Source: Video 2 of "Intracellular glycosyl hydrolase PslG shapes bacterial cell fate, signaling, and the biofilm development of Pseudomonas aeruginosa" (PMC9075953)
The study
PSL is a sticky exopolysaccharide of the P. aeruginosa biofilm matrix. PslG, an enzyme that can cut PSL, is encoded within the psl operon that makes it. The authors compare the wild-type strain PAO1 with pslG mutants, following single cells and whole biofilms, to find out what PslG does inside the bacterium.

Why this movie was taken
It follows the ΔpslG strain (in-frame deletion of pslG) growing on the glass surface of a flow cell under flowing Jensen's medium at 30 °C; a companion movie shows PAO1. It is a single panel. Green is GFP, which tags the bacteria; PSL itself is not stained. Images were taken with a 100x oil objective (plus 2x magnifier) on a field of about 66.5 x 66.5 µm, one every 10 min for 10 h, played at 5 fps. No clock is printed; the file contains more frames than were recorded, so many are repeats. Scale bar 5 µm.

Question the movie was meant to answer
How do ΔpslG cells occupy and arrange themselves on the surface over the first hours of biofilm growth?

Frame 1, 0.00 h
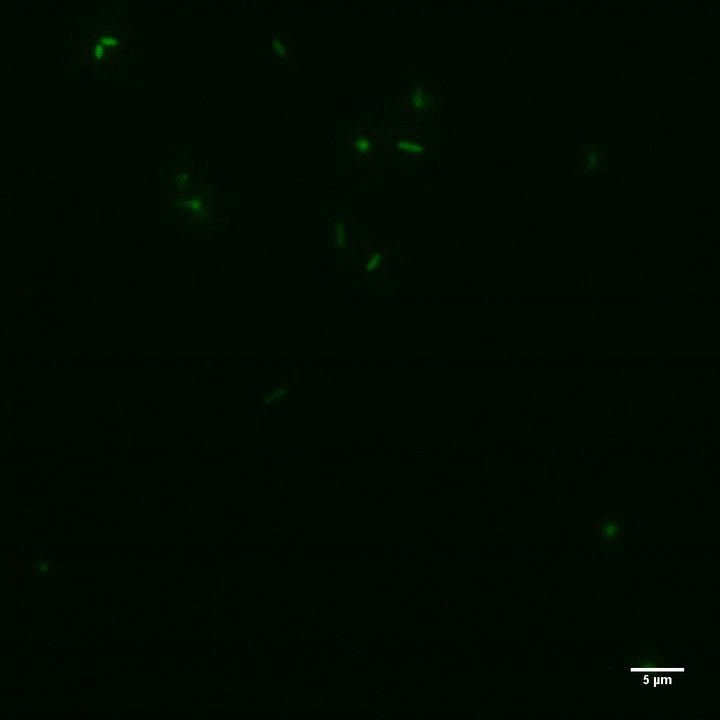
The ΔpslG cells are at the founding stage of a biofilm: about fifteen scattered bacteria hold onto the glass against the flow, with most of the surface still empty. *P. aeruginosa* normally arrives by flagellar swimming and often attaches first by one pole. It then lies down along its side, and type IV pili can pull it across the surface. Attached cells export PSL, which glues them to glass and to each other and, in wild-type PAO1, is also left behind as trails that bias where later cells settle. Whether daughters stay or leave after each division then decides if the surface fills evenly or in clumps.

These cells still carry the other psl genes but lack PslG, a hydrolase that can cut the polymer. The movie therefore tests whether PSL made without it changes how cells separate, move and cluster. Cytoplasmic GFP reports cell bodies only, so any role of PSL must be inferred.

Several cells lie flat as single short rods, while the rounder, blurred ones are probably tethered by a pole and standing up. Most are solitary; one touching pair and one small group could be recent sisters or chance neighbours. No long chains or microcolonies exist yet.

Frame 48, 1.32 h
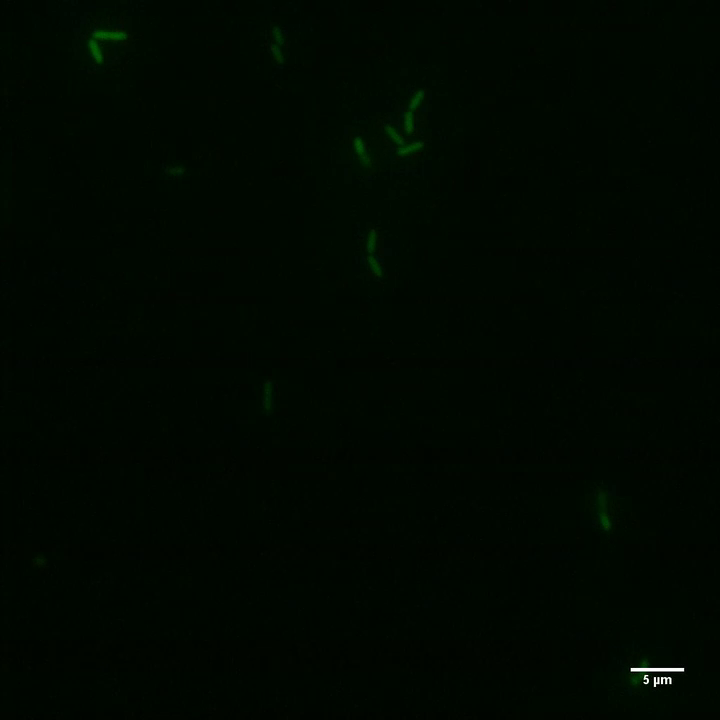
The ΔpslG founders have begun dividing, and their daughters stay where they are born. Four firmly held rods lengthened in place and then divided. The first split by about 0.9 h and the other three between 1.1 and 1.3 h; another, near the lower right, looks about to. Each sister pair still meets end to end, bent into a shallow angle or a V, as expected if the septum has closed but the new poles have not parted. Uncut PSL could be holding them, but newly divided wild-type cells also touch briefly, so persistence through the next cycle is the real test.

Several blurred, round founders now lie along the glass as rods, supporting the earlier reading that they stood on a pole. Other cells are held weakly: one keeps pivoting about its spot, probably by one pole, and at least three founders have left. Losses therefore offset births, and the surface remains mostly empty.

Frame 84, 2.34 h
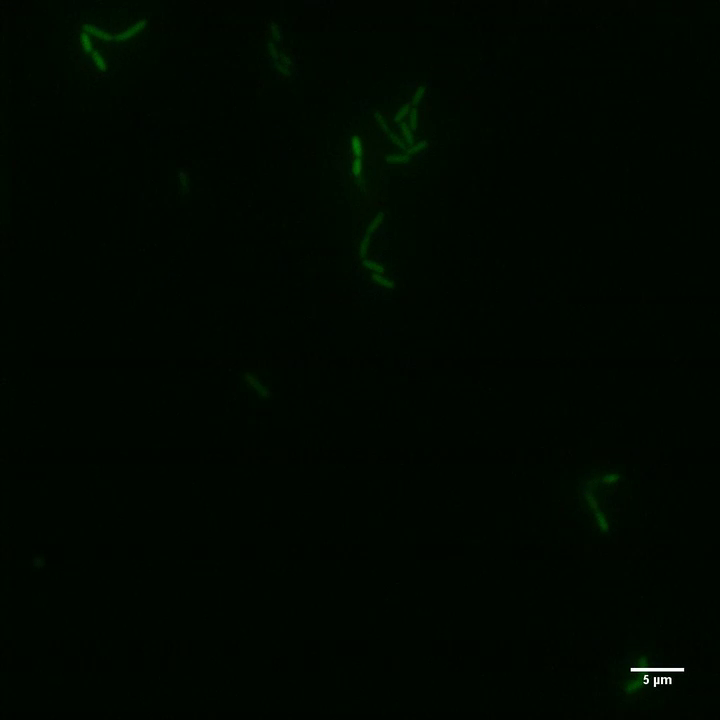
The anchored ΔpslG cells are completing another division cycle without dispersing, so sister pairs are becoming short, bent chains. In the isolated pair below the main group, the lower daughter divided between 2.0 and 2.2 h, while its longer, curved sister has not clearly split. All three cells remain in contact, so the old junction has lasted about a full cycle. This strengthens the case for delayed separation, perhaps through uncut PSL holding the poles, although GFP cannot show the link and wild type must be compared.

The main group has grown from four cells to about seven, through births rather than arrivals. Elongating cells probably push against attached neighbours, bending the chains and sliding some sisters alongside each other.

The two loosely held cells still swing or tip up. Each briefly looked longer or double, then appeared as one short rod, so they may have divided and lost a daughter to the flow, though tilting could also shorten their outline. Firm attachment therefore seems to decide which lineages build clusters.

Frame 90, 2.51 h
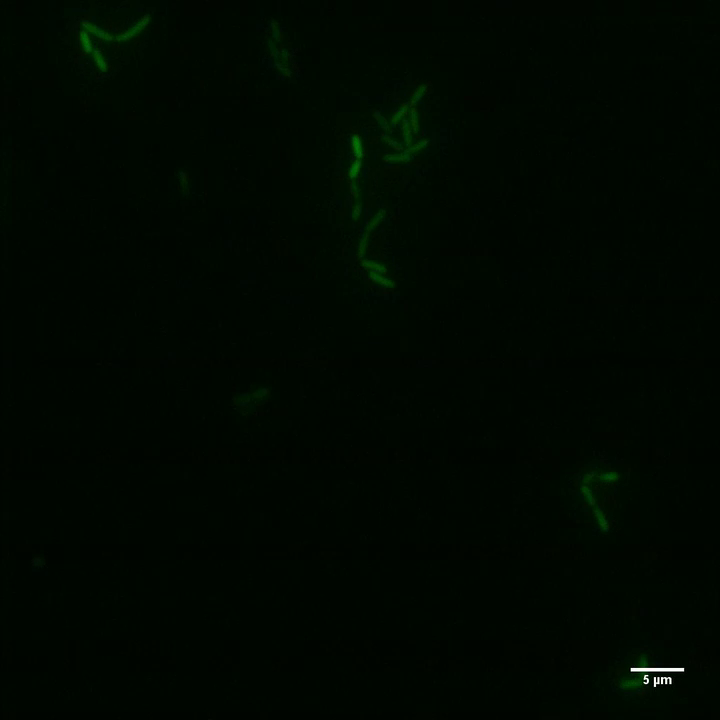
The ΔpslG lineages keep growing by division without dispersal, and daughters that had lifted off the glass seem to be lying back down within their chains. Below the brightest pair, where only a faint haze showed before, two dimmer cells or one deeply constricted cell now continue the line to make a chain of about four. The haze suggests a tilted relative still joined by its pole, though a captured newcomer cannot be excluded. Likewise, the blurred bend of the lower-right chain now resolves into a rod.

In the main group, the long outer cell has divided into two rods lying at a new angle, bringing the total to about eight. In the chain below, the two short sisters have lengthened and overlap more side by side, as if growth slides them past each other while something, perhaps uncut PSL, keeps them together. Their curved sister is kinked near its middle, but division is uncertain.

The loosely held cell in the open area has swung round and looks longer, so its anchoring remains weak.

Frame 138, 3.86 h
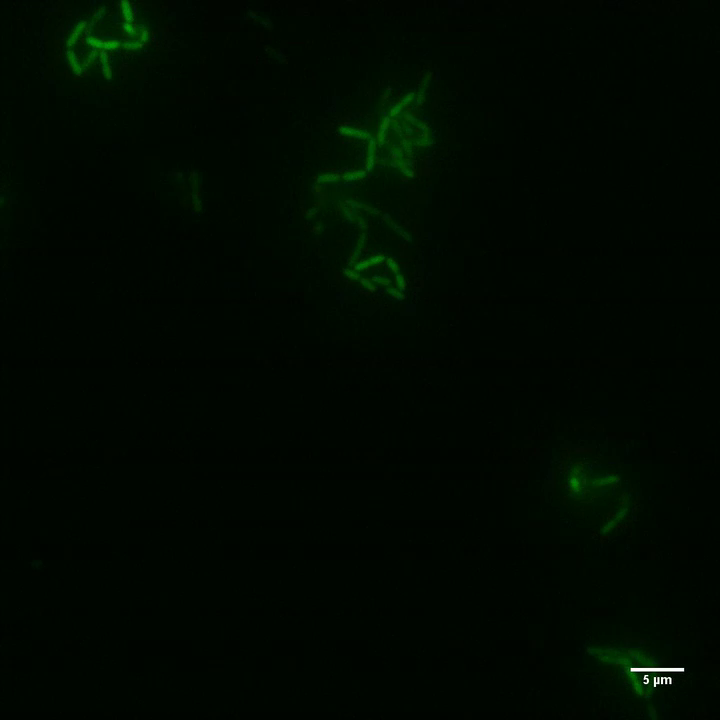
The well-anchored ΔpslG lineages have gone through another round of division and are folding their end-to-end chains into loops and zigzags. In the lower chain, the two side-by-side sisters both divided by about 3.0 h. Their four daughters bowed into a small ring, and most have divided again by now, giving a cycle of a little under an hour. The kinked, curved sister bent sharply by 3.2 h, its halves still meeting, so it had probably divided at the kink.

The brightest pair became a four-cell zigzag that now touches the main group, merging clusters by growth rather than migration. Elongation probably buckles chains whose poles stay linked, with uncut PSL a candidate linker. At upper left, an open loop held until 3.6 h, then folded abruptly, suggesting hinge-like junctions.

Linkage does not guarantee anchorage. The lower-right chain now shows gaps and a compact bright spot, probably an upended cell. The loosely held cell in the open area is gone, and the faint upper group has dwindled, by detaching or lifting out of focus.

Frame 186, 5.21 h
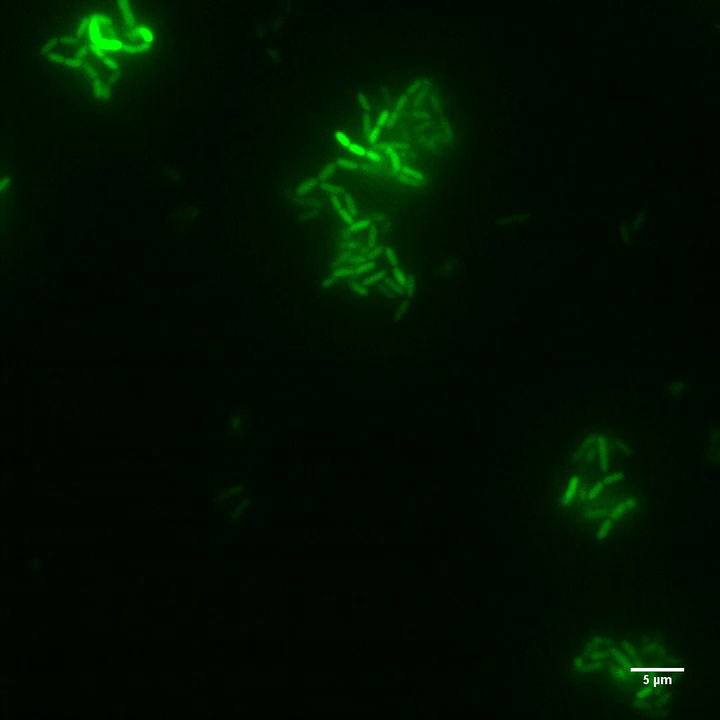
The established ΔpslG families have kept nearly all their growth local, so their chains are crumpling into clusters while the glass between them stays almost bare. The main group and the chain below are now joined by a continuous zigzag: its faint side arm folded in or lifted away between about 4.3 and 4.5 h, the remaining cells lay down more firmly, and births filled the lower ring. Elongation probably keeps buckling links that do not open, with uncut PSL still only a candidate glue.

The lower-right family recovered. Its upended cell lay down as a rod by 4.0 h, and three or four visible cells became roughly ten, so tilting does not doom a lineage that stays tethered. That rod itself then thickened and brightened without a clear division while its neighbours multiplied.

A few dim newcomers have settled in open areas; one seen from about 4.0 h is now a pair lying side by side, so sisters can swing out of line early.

Some cells in the upper-left and main groups glow far brighter than their relatives. Stacking, slow division or uneven GFP content could explain this. The thick upper-left hook probably contains several overlapping or linked cells rather than one undivided cell, because separate pieces of the folded chain lay there until about 4.8 h and their boundaries blurred together only at 5.0 h.

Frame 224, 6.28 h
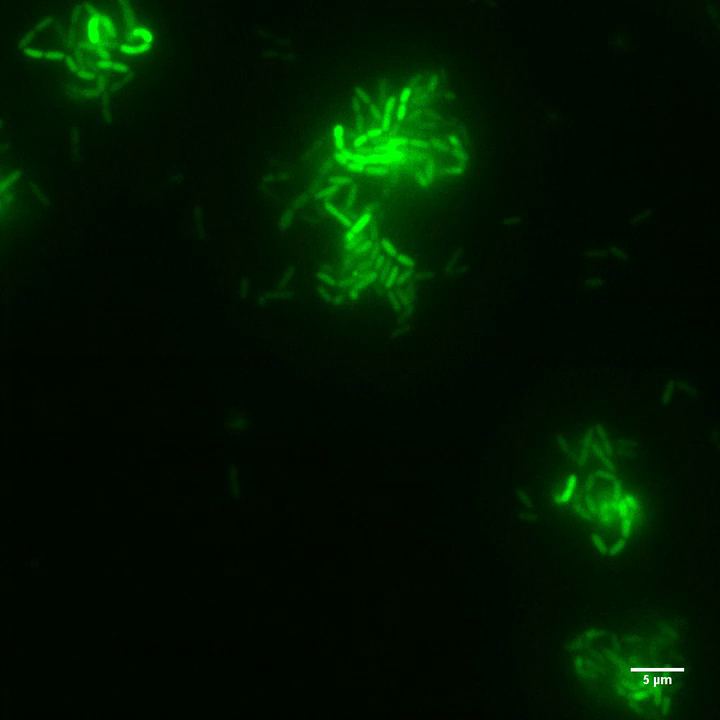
The ΔpslG families keep adding daughters faster than they spread, so their folded chains are packing into thicker bundles. In the main group, the brightest chain stays joined end to end while its lead cell swings to a steep angle, again hinge-like, and the cells behind it crowd into a bright, overlapping band, probably partly stacked. In the lower ring, rods that were long and roughly parallel at about 5.75-5.9 h became rows of shorter ones by 6.1-6.3 h, as expected from division. Growth there now also aligns cells side by side.

The lower-right family bowed into closed and open loops from about 5.75 h, further supporting buckling of linked chains. Uncut PSL remains an inferred linker.

Colonization of open glass has picked up: dim singles and small groups are more numerous, and one rod became a V-shaped pair by 5.9 h. Some shift position, so they are weakly held. They could be newcomers or cells shed by clusters, so retention is strong but perhaps incomplete.

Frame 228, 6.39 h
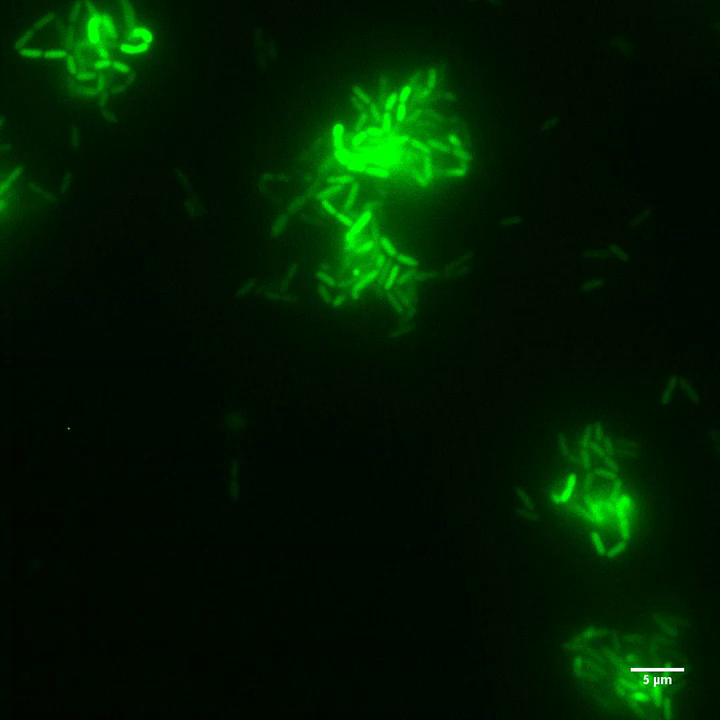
The ΔpslG families are still dividing in place, and new sisters remain linked even where there is room to part. The long rod bridging the main group to the lower ring is now two cells in line, and a rod above the brightest band has become two meeting at a slight bend. In open glass, the dim isolated rod below the families also now looks like an end-to-end pair, so crowding is not needed to keep new sisters together, although this soon after division wild-type sisters could touch too.

The cells of the brightest band can no longer be told apart, but this is weak evidence for new stacking: the whole field, including the nearly bare glass, brightened by about 20-25% in this one step, so already overlapping cells have mostly been pushed into saturation. The band's steeply angled lead cell stays attached.

Outlying cells are less secure: several dim ones pivoted or shifted, and one that was blurred now lies flat. The thick upper-left hook has not visibly divided.

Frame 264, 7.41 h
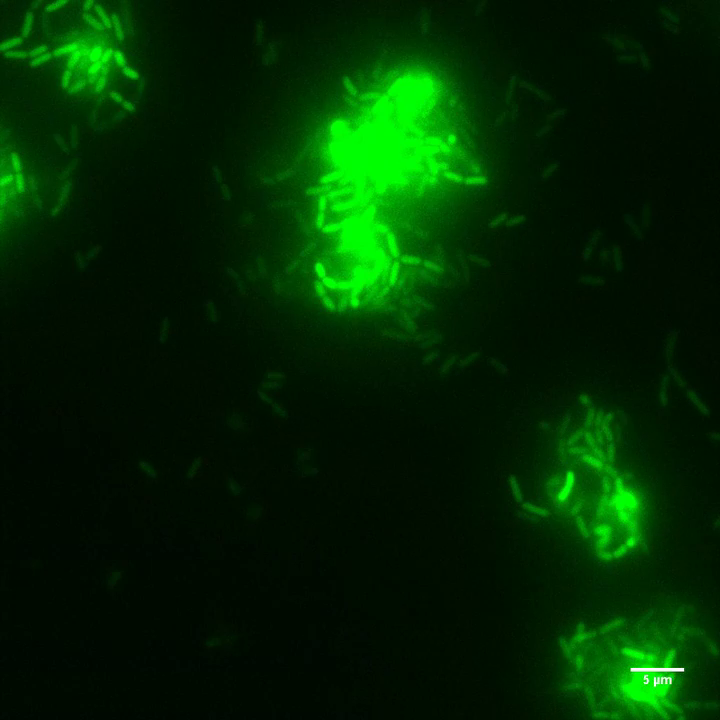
The main ΔpslG families are probably now growing upward as well as outward, turning folded chains into small microcolonies. The bright core spreads step by step, a second dense mass forms at its upper edge from about 7.0 h, and the lower ring fills by 7.4 h. Daughters held in place probably stack over one another, although saturation hides their number. In the bridge, rods now lie side by side, while edge chains still meet end to end.

The V-shaped pair in open glass has become four cells in a branched chain. Its arms swing widely between exposures yet stay in contact, so linkage outlasts a cycle without crowding and without firm hold on the glass. Uncut PSL remains the inferred linker.

Some of the brightest cells are lost. A bright bent cell in the upper-left family disappears by 6.5 h, and the neighbouring hook rounds up at one end, dims to a faint outline of the same shape by 6.7 h, and is gone by 6.8 h. An outline left in place fits loss of cytoplasmic GFP, as in lysis, at least as well as tipping up and detaching; in other *P. aeruginosa* biofilms, rods round up just before explosive lysis (PMC4834629). The dim in-line pair noted earlier did not persist. Dim outliers have nonetheless multiplied, including some just below the lower ring, through settlement, local shedding or division.

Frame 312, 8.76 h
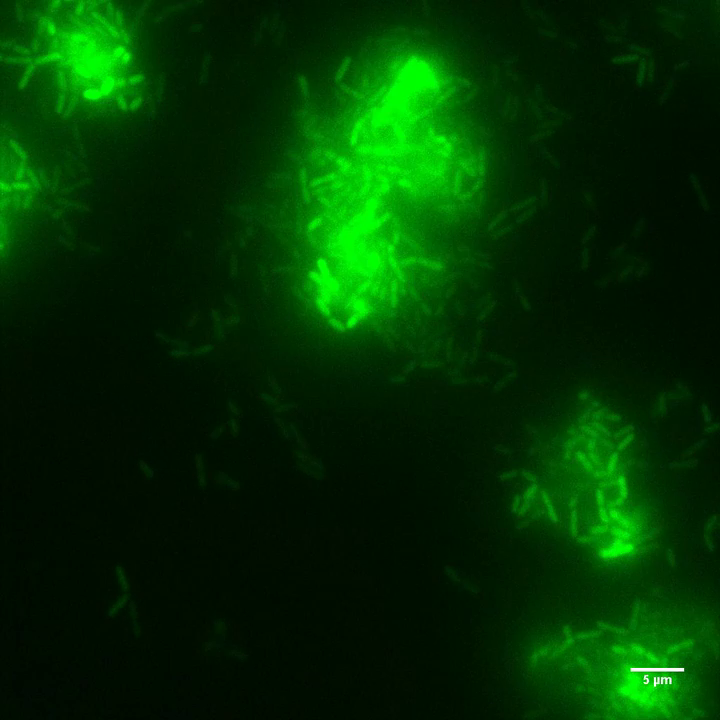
The ΔpslG microcolonies keep growing while their chains refold, and the main core is reorganizing. Its solid glow loosens from about 7.5 h, when the steep, round-tipped lead cell drops to a faint outline, and by 8.5 h crossed rods show through a broader haze. Upward growth out of focus probably contributes to that haze. Part of the dimming is shared by the whole field at 8.3 h, so brightness cannot measure biomass here.

Edge chains give clearer evidence. The core's right-hand arm bent into a V by about 8.1 h, then curled into a loop as it gained cells, consistent with linked poles buckling during elongation. In open glass, a lone rod at lower left gained a shorter neighbour at 7.8 h, probably a settler because the rod kept lengthening, and then divided by 8.2 h. The three now touch, so this cluster mixes kinship and settlement. Neighbouring rods beside the core lengthened into two parallel rows.

The branched chain in open glass curved into an arc of about six or seven cells by 7.8 h, then parted by 8.0 h with some members gone, so links or anchorage eventually fail. The thick, bright rod of the lower-right family also vanished between 7.5 and 7.7 h, leaving haze; detachment or lysis would explain it. Dim cells nonetheless multiply around the main family, through division, settlement or local shedding.

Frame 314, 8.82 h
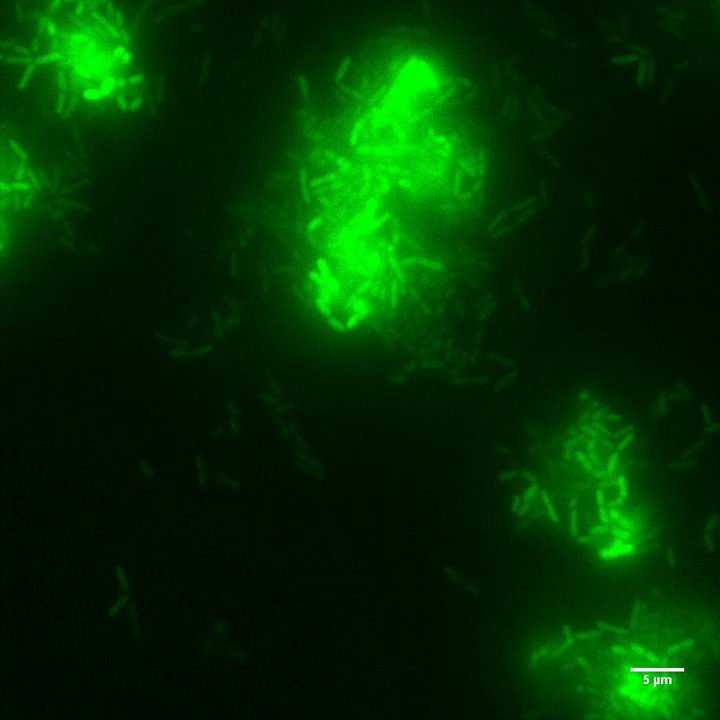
The ΔpslG community shows no change that can be read as growth, division, movement or detachment. Every cell I can follow, including the weakly held outliers, keeps its place and outline. Since these cells have been dividing in a little under an hour and the loose ones often pivot, this is most likely the same recorded exposure repeated, so it does not show that growth has paused or that attachment has firmed up.

The arrangement itself still fits the earlier reading. In the lower-right family, rods meet end to end around a small closed loop and along angled chains, while brighter cells lie side by side at its lower edge. That mixture is what buckling chains of still-linked sisters would probably produce, with uncut PSL the inferred linker.

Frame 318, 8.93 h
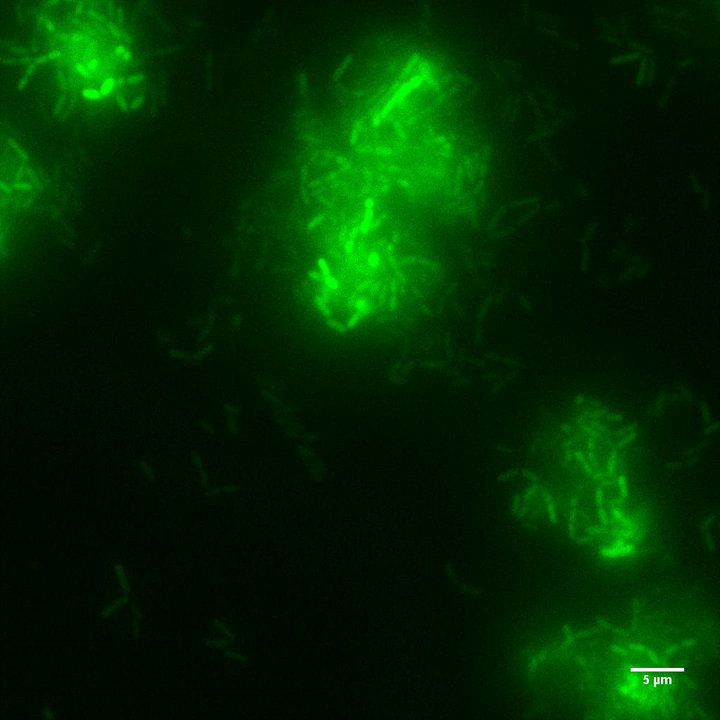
The main ΔpslG microcolony keeps its bright chains, which now stand out as individual structures. Its two most intense masses resolve into a straight bright line about 7 µm long at the upper edge and a short, slightly bent row in the middle. The line is probably two or more cells joined end to end, with a small separate bead at one end, though an undivided long cell is possible. This does not show that overlying cells left: the whole field, open glass and every family included, dims by about 13-14% in this one exposure, and the saturated masses fall about as far as that predicts. Too sudden and too widespread for GFP dilution by growth, the drop is most likely a change in illumination or focus that lets chains hidden by saturation be seen.

The anchored framework stays put: the lower ring's rim and the lower-right loop keep their arrangement. In open glass, weakly held cells still move. Two separate dim rods now nearly meet in a V, showing that some touching pairs form by pivoting rather than from fresh division. A blurred group nearby now lies flat as three rods.

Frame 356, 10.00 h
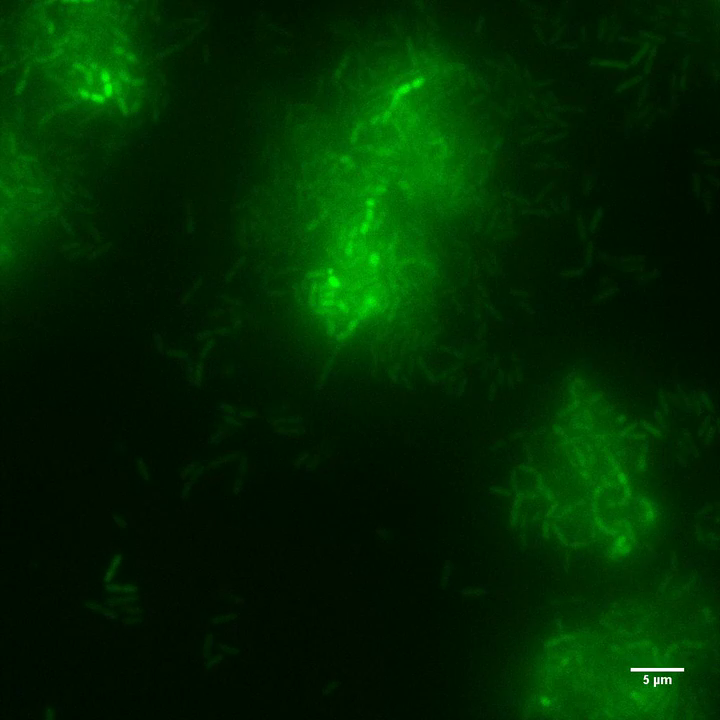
The ΔpslG biofilm ends this interval as dense, linked families surrounded by a growing scatter of dim cells. In the main microcolony, the straight bright line shows a separate end bead by 9.0 h and kinks by 9.3 h, when it already looks beaded; the short row in its middle segments likewise. This favours chains of joined cells over one undivided cell. Because neither chain clearly lengthens, division with little elongation is possible, though tilting could also shorten the segments. The lower ring's bright two-part rod shrinks to a spot by 9.4 h, so a cell there probably tipped up, left or lost its GFP.

Linked growth is clearest in the lower-right family, where a chain curls into a near-closed loop between about 9.3 and 10 h, as buckling predicts. Broader haze suggests thickening, although bleaching or GFP dilution could add to the dimming.

In open glass, the lower-left V becomes a cluster of about six rods, several side by side. Division probably contributes, perhaps with settlement. In the companion PAO1 movie, sisters are often visibly apart 10-20 min after division, so lasting linkage does distinguish this strain; uncut PSL remains the inferred linker because GFP cannot show it.

